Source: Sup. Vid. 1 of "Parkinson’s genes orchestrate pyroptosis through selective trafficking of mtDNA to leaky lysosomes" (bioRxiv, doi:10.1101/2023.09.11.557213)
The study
The authors use adenovirus to overexpress MAPL, a SUMO E3 ligase anchored in mitochondria, in cultured human cells, and examine cell death, mitochondria, mitochondrial DNA (mtDNA) and other organelles.

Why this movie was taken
It follows DNA and mitochondria together in living cells, to complement images of fixed cells. The text places it with the MAPL-expression experiments. The cell line is not named for this movie; it is probably U2OS. PicoGreen, a DNA-binding dye, labels DNA, and MitoTracker Deep Red labels mitochondria. No colour key is given: magenta is probably MitoTracker and green PicoGreen, with strong overlap appearing white. It is a single-panel, spinning-disk confocal time-lapse (100x oil objective, 37°C) of a very small cropped field, 81 frames. The methods give 1 frame per 1.5 s for videos; no clock or scale bar is visible in the frames supplied.

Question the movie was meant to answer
How do the DNA signals behave relative to the mitochondria over time, in position, movement and shape, if they change at all?

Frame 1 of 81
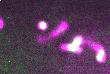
Mitochondria in this small part of a cultured cell carry their own genome, which TFAM packs into nucleoids held at the inner membrane; size estimates run from about 100 nm to 300 nm or more (PMC10082775). In healthy cells many nucleoids are spaced along a tubular network that fuses, divides and travels on microtubules, and the DNA normally stays in the matrix. MAPL sits in the outer membrane and SUMOylates targets including the fission GTPase Drp1, and its overexpression fragments mitochondria in other cells (PMC12343876). The movie asks whether mtDNA then stays with its organelle, moves within it or leaves it.

Here the mitochondria are mostly short pieces, consistent with fragmentation, though one small crop without a control cannot prove it. The bent mitochondrion and the curved tubule share continuous MitoTracker, so they are probably one branched organelle, unlike the rod, which is clearly separate from them. DNA is unevenly shared: PicoGreen probably overlaps MitoTracker strongly in a small round body, in the bent part and at the far end of the tubule, while the rod has little and a mitochondrion cut by the edge of the field has almost none. Such large DNA-rich patches could be clustered or enlarged nucleoids, although saturation and blur would also swell them. The round body may be a small mitochondrion or a vesicle derived from one; its MitoTracker rim argues against naked DNA. No DNA signal is clearly free of mitochondria yet.

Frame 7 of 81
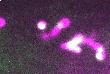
The mtDNA stays with its mitochondria over these roughly 9 seconds, but the larger patches change shape with or inside the organelles. In the curved tubule, the DNA at the far end resolves into two touching beads, clearest in frames 5 and 7. This suggests at least two nucleoids or clusters side by side, although they partly blur together in between. In HeLa cells, nucleoids sharing a mitochondrion attach and detach about twice in two minutes without fission or fusion (PMC5595809), so a real separation is as plausible as a change of viewing angle. The bent part opens into a fork with DNA in both arms, probably because the organelle itself is flexing or turning.

The rod's weak, spread PicoGreen signal brightens into a compact spot just behind the rounded tip, perhaps a nucleoid coming into focus. Its faint tail comes and goes, and the stretch of tubule joining the fork brightens and dims without breaking. Both fit movement through the focal plane better than repeated fission and fusion. The round body barely moves, and its DNA shifts only slightly against the MitoTracker rim. No DNA has visibly escaped.

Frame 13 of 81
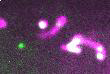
A PicoGreen-positive particle appears at the pointed tip of the forked mitochondrion and moves away, the first DNA signal here that is clearly outside the MitoTracker. Nothing is visible beside the tip in frame 9, and the tip itself held no growing DNA spot beforehand. In frame 10 the particle touches that tip, overlapping it slightly, and looks dimmer and drawn out, as if moving during the exposure. It then travels about four mitochondrial widths within one frame and slows over the next two, keeping an almost straight path.

A nucleoid, or a small DNA-containing vesicle, may have left the organelle there, but no exit is seen. A particle that crosses four widths in 1.5 seconds could also have reached the tip from elsewhere between frames, or come into focus there, for example as an endosome or lysosome carrying DNA or a depolarised fragment. The fast, straight run suggests motor transport, but free diffusion could also cover this distance. A delay between channels cannot explain the missing MitoTracker, because the particle still lacks it after slowing.

The fork stays intact with no measurable drop in its PicoGreen, which argues against wholesale rupture, though its saturated centre could hide a small loss. The rod only flexes, keeping its nucleoid.

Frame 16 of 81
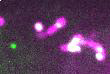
The DNA particle keeps travelling away from the forked mitochondrion, still compact and still without MitoTracker. It advances about a third of a mitochondrial width per frame in three similar, nearly collinear steps, much more slowly than its first jump. That persistence favours directed transport over free diffusion, perhaps a vesicle on a microtubule or cytoplasmic drift. Its steady PicoGreen signal suggests DNA held together by packing proteins or a membrane, not dispersing or being degraded on this timescale. Neither dye shows whether a membrane encloses it, and its origin in the fork remains inferred.

The fork stays in place, so stage drift does not explain this travel. Its DNA now looks like two broad lobes meeting at a narrower waist, and its pointed tip, where the particle appeared, is MitoTracker-positive but DNA-poor. Bending could produce both.

The round body shifts toward the rod's faint tail in the last frame with its DNA still inside, while the rod's nucleoid sharpens, probably by coming into focus.

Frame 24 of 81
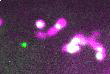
The free DNA particle reverses and heads back toward the mitochondria, so its outward run was not a one-way exit. It returns by roughly one mitochondrial width over the first three frames, then stalls and jitters until a small further step at the end. The reversal weakens my earlier suggestion of cytoplasmic drift, especially as the neighbouring mitochondria do not follow. Run, pause and reversal fit a vesicle pulled by opposing motors, but a confined particle diffusing could trace the same path; my earlier preference for directed transport was too strong.

The particle still gains no MitoTracker and stays compact. Its PicoGreen dims around frame 21 and then recovers, more like a brief move out of focus than DNA loss.

The resident nucleoids hold position: one behind the rod's tip, two touching beads in the curved tubule. The fork's pointed tip shortens slightly and its DNA lobes close together, probably by bending. No second particle leaves.

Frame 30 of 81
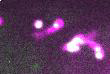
The free DNA particle makes a second fast run, then pauses and fades, so its movement is intermittent. After a small step it covers about one and a half mitochondrial widths, then nearly three more, in consecutive, nearly collinear steps. It stays almost still at frame 28, edges back slightly, then jumps just over one width on a new heading, away from the fork. Two aligned fast steps followed by an abrupt stop revive motor-driven transport of a vesicle as a good candidate, although so few steps cannot exclude diffusion. The first run brings the particle nearer the fork, but it does not rejoin it or gain clear MitoTracker.

PicoGreen weakens from frame 28 and is only a faint blur by frame 30. The particle is probably leaving the focal plane; bleaching or DNA unpacking could contribute, but the resident nucleoids stay bright.

A MitoTracker-positive, DNA-poor side branch now shows where the fork meets the curved tubule, strongest in frames 24, 28 and 29. It probably tilts in and out of focus; new outgrowth is possible, since only a trace was there earlier. The resident nucleoids remain inside their mitochondria.

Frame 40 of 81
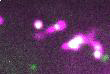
A second DNA particle without MitoTracker arrives, so free DNA here is not confined to one object. It appears at the edge of the field in frame 34, moves in, then lingers against the DNA-rich end of the curved tubule through frame 40. It approaches from outside rather than emerging from that end while in view, so its source is unknown. Contact with a mitochondrion is therefore not evidence of release from it, and the same caution applies to the first particle at the fork. Contact with the tubule could be tethering or chance overlap.

The first particle continues on its new heading for nearly one more mitochondrial width by frame 31, so two aligned steps carried it away from the fork. It then stops and creeps slowly, more like confined motion. Its PicoGreen returns, supporting loss of focus, not DNA degradation, at frame 30.

The rod swings but keeps its nucleoid on the shoulder where its shaft widens into the rounded tip, without dividing. The fork's DNA lobes merge into one mass whose PicoGreen falls by about a fifth between frames 34 and 40, and its DNA-poor tip lengthens, while the tubule's inner bead dims by frame 40. Bending, focus or overlapping nucleoids could explain these changes. The side branch stays visible and DNA-poor.

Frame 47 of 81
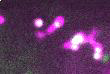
The second DNA particle stays beside the DNA-rich end of the curved tubule for the whole interval, about 10 seconds, only jittering by a fraction of a mitochondrial width. That makes a chance pass less likely and favours tethering or confinement. The tubule end itself hardly moves, so whether the two are physically linked is untested. The particle gains no MitoTracker and does not visibly merge with the tubule.

The first particle does the opposite. It wavers until about frame 42, then creeps away from the mitochondria and is a faint blur at the edge of the field by frame 47. It is probably leaving the view rather than being degraded, since its PicoGreen dimmed and recovered on the way.

Inside the mitochondria, the tubule's inner bead brightens again, arguing against DNA loss at frame 40. The fork's merged DNA resolves into a large and a small lobe, so at least two clusters probably persisted. The rod pivots more steeply, carrying its nucleoid along.

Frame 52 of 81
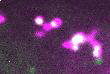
The free DNA stays near the mitochondria instead of leaving. The first particle did not exit as I predicted: its PicoGreen brightens through frame 49, then it edges back into view and sits almost still while dimming again. That supports focus changes over DNA breakdown.

The second particle holds beside the curved tubule until frame 50, then slips around to just beyond its tip by frame 52. The tubule's two DNA beads draw together as its end shifts slightly. Remaining close while changing sides suggests a loose tether or local confinement rather than a fixed attachment. It still gains no clear MitoTracker, so re-entry is not supported.

The rod swings back until its rear end abuts the round body by frame 52, a contact between two mitochondria in which each keeps its own DNA. The rod's shaft narrows slightly at frames 51–52, and its nucleoid sits beside that shallow waist, on the side of the rounded tip. In other cells, replicating nucleoids often mark fission sites, but this waist has not divided. The bent tail stays linked to the rod by faint MitoTracker, so no fission is shown there either.

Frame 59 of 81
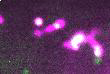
The second DNA particle remains confined at the tip of the curved tubule. It shifts by up to about half a mitochondrial width, swinging out by frame 55 and returning by frame 59, without gaining MitoTracker or merging. Having stayed near this end since about frame 40, it is probably loosely tethered or caged, though physical contact is still unproven.

The first particle holds roughly steady through frame 56, then moves just over one width further from the mitochondria by frame 57 and pauses again near the edge of the field. It looks faint at frame 57 but compact again afterwards, so focus explains the dimming better than DNA breakdown.

The rod swings away from the round body, ending their contact, and straightens, its nucleoid still on the shoulder behind the rounded tip while the shallow waist stays undivided. The MitoTracker link to its tail strengthens at frames 54–55, weakens, then returns by frame 59, as expected of one organelle bending through focus. The fork's DNA lobes stay distinguishable until frame 58 and blend at frame 59, through flexing or contact between nucleoids; no new particle leaves.

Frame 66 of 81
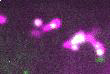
The second DNA particle now follows the curved tubule as its end swings. Both shift outward by about a third of a mitochondrial width between frames 59 and 66, keeping nearly the same spacing while the fork stays in place. This shared movement strengthens the case for a tether, although the step is small and both could be sharing a local cytoplasmic flow. The particle looks slightly broader along the tip, but still does not clearly gain MitoTracker or merge. The first particle only wavers by the edge of the field.

Inside the mitochondria, DNA clusters separate again: the fork's small lobe reappears from frame 60, and the tubule's inner bead stands apart from the brighter outer one by frames 64–66. This recurrence supports persistent neighbouring nucleoids rather than lasting fusion at frame 59. They may be seen at changing angles, or may attach and detach as nucleoids do in HeLa cells (PMC5595809).

The rod shifts back until its rear end meets the round body again by frame 66, its nucleoid still on the shoulder behind the tip, while its tail fades, probably out of focus. The round body's PicoGreen weakens from frame 64; defocus or bleaching could explain this, and no DNA is seen leaving it.

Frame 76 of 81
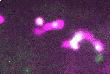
The second DNA particle stays outside MitoTracker and near the curved tubule, but their movements are only loosely coupled. The tubule's tip draws back by about three-quarters of a mitochondrial width, mostly after frame 71, while the particle ends almost where it began and the gap widens. This weakens the tether I favoured at frame 66; confinement in the nearby cytoplasm or a slack link fits better. The first particle, faint and probably out of focus, drifts inward by frame 73, then turns back without a sustained run.

The tubule's two DNA beads close into one patch as it retracts, and its PicoGreen falls by roughly 40%. MitoTracker dims there too and the DNA-poor side branch fades, so tilting out of focus is likelier than DNA loss. The fork's small DNA lobe stands off from a rounded large one at frame 69, then draws in until both form a continuous bent mass by frame 76; flexing or nucleoid contact is likelier than DNA fusion. The fork–tubule junction dims at frames 71–74 and recovers, so it shows no lasting fission.

The rod stays pressed against the round body for most of the interval, with MitoTracker filling the gap. Each keeps its own DNA, so this is close contact, not proven fusion. The round body's PicoGreen recovers, arguing against bleaching or DNA loss.

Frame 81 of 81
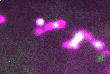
Over the last 7 seconds, the free DNA stays outside the mitochondria. The second particle dims and broadens, shifts by about half a mitochondrial width at frame 79 and partly returns, while the curved tubule's DNA-rich tip retracts a little further from it. Confinement in the cytoplasm still fits better than a tight tether. At frames 80–81, a MitoTracker-positive, DNA-poor strand enters beside the particle and reaches the tubule's tip in the last frame. It is probably a neighbouring mitochondrion or one coming into focus; touching, overlap and fusion cannot be told apart in a single frame. The first particle flickers near the edge of the field and is barely detectable at the end, probably through defocus.

The fork's DNA straightens into one bar. The rod remains against the round body, and its thin link to its tail weakens, then strengthens by frame 81, with its nucleoid still behind the rounded tip, so no lasting fission is shown.

Across the movie, most DNA remains in the mitochondria while two compact particles persist without MitoTracker. Release of mtDNA by the fork at frame 10 is possible, but PicoGreen cannot identify the DNA's origin, and these frames cannot attribute it to MAPL without a control.

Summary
Mitochondria keep their DNA in compact nucleoids, normally held in the matrix. MAPL overexpression promotes fission in other cells (PMC12343876), and the short mitochondria here fit that, without proving it. At 1.5 s per frame the movie lasts about 120 s, and most PicoGreen-positive DNA stays within MitoTracker throughout. The fork and curved tubule remain continuous and are probably one branched mitochondrion, with a DNA-poor side branch visible from about 35 to 105 s. Its DNA lobes and beads repeatedly separate and blend, as the organelle flexes or as nucleoids attach and detach. The rod keeps one nucleoid behind its rounded tip, never visibly divides, and lies against the round body from about 98 s.

At about 13.5 s (frame 10), a DNA particle lacking MitoTracker appears at the fork's DNA-poor tip, then moves away, covering about four mitochondrial widths in one frame. It reverses at about 24 s, runs fast toward the mitochondria at 36–39 s and away again at 42–45 s, then mostly wavers, moving in and out of focus. From about 50 s a second particle enters from outside and lingers by the curved tubule to the end. Neither visibly re-enters a mitochondrion. Motors, diffusion and local confinement could all contribute to their movement.

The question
Partly answered. DNA shows two behaviours. Most moves with its mitochondrion as compact beads or larger masses whose outlines change (frames 1, 16, 40, 59, 81). Late dimming of the tubule's DNA comes with dimming of its MitoTracker, so it looks like defocus. Two compact particles lie outside MitoTracker: one is mobile, with runs, pauses and a reversal (frames 10–31), and one is confined near the tubule tip (frames 40–81).

Frames 9–13 are compatible with release, but no exit is resolved. The fork's PicoGreen does not measurably fall, though saturation could hide a small loss, and so fast a particle could have arrived between frames. The second particle shows that free DNA can come from elsewhere. PicoGreen does not identify mtDNA, neither dye reveals an enclosing membrane, and no control is shown. Release, its route and its dependence on MAPL therefore remain unproven.

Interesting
1. The free particles move differently: one runs intermittently, the other stays near a mitochondrial tip but is only loosely coupled to it. They could be DNA-containing vesicles in different transport states, or both could be diffusing in different surroundings. In HeLa cells under mtDNA replication stress, mtDNA passes to endosome-related vesicles (PMC11970507). In a companion movie with a third marker, whose identity was not available, most of what appears to be non-mitochondrial DNA overlaps that marker for about the first minute. Confidence: moderate for the difference, low for the cause. Test: track many particles in 3D with TFAM, endosome, lysosome and microtubule markers, with and without nocodazole.

2. The fork keeps a large DNA mass that repeatedly resolves into lobes, while the rod has one small spot. In HeLa cells, nucleoids attach and detach about twice in two minutes without fission, and too much of a related DNA dye enlarges them (PMC5595809). Confidence: moderate that several clusters exist; saturation and dye may exaggerate size. Test: super-resolution imaging of TFAM and DNA, with EdU for replication, in control and MAPL cells.

3. The rod's nucleoid stays where the shaft widens into a swollen tip, beside a shallow waist at frames 51–53, without division. This could be an unproductive fission site, or simply DNA filling a wider region. Confidence: low, as MitoTracker is saturated. Test: image Drp1, ER and a replication marker together, then inhibit Drp1.

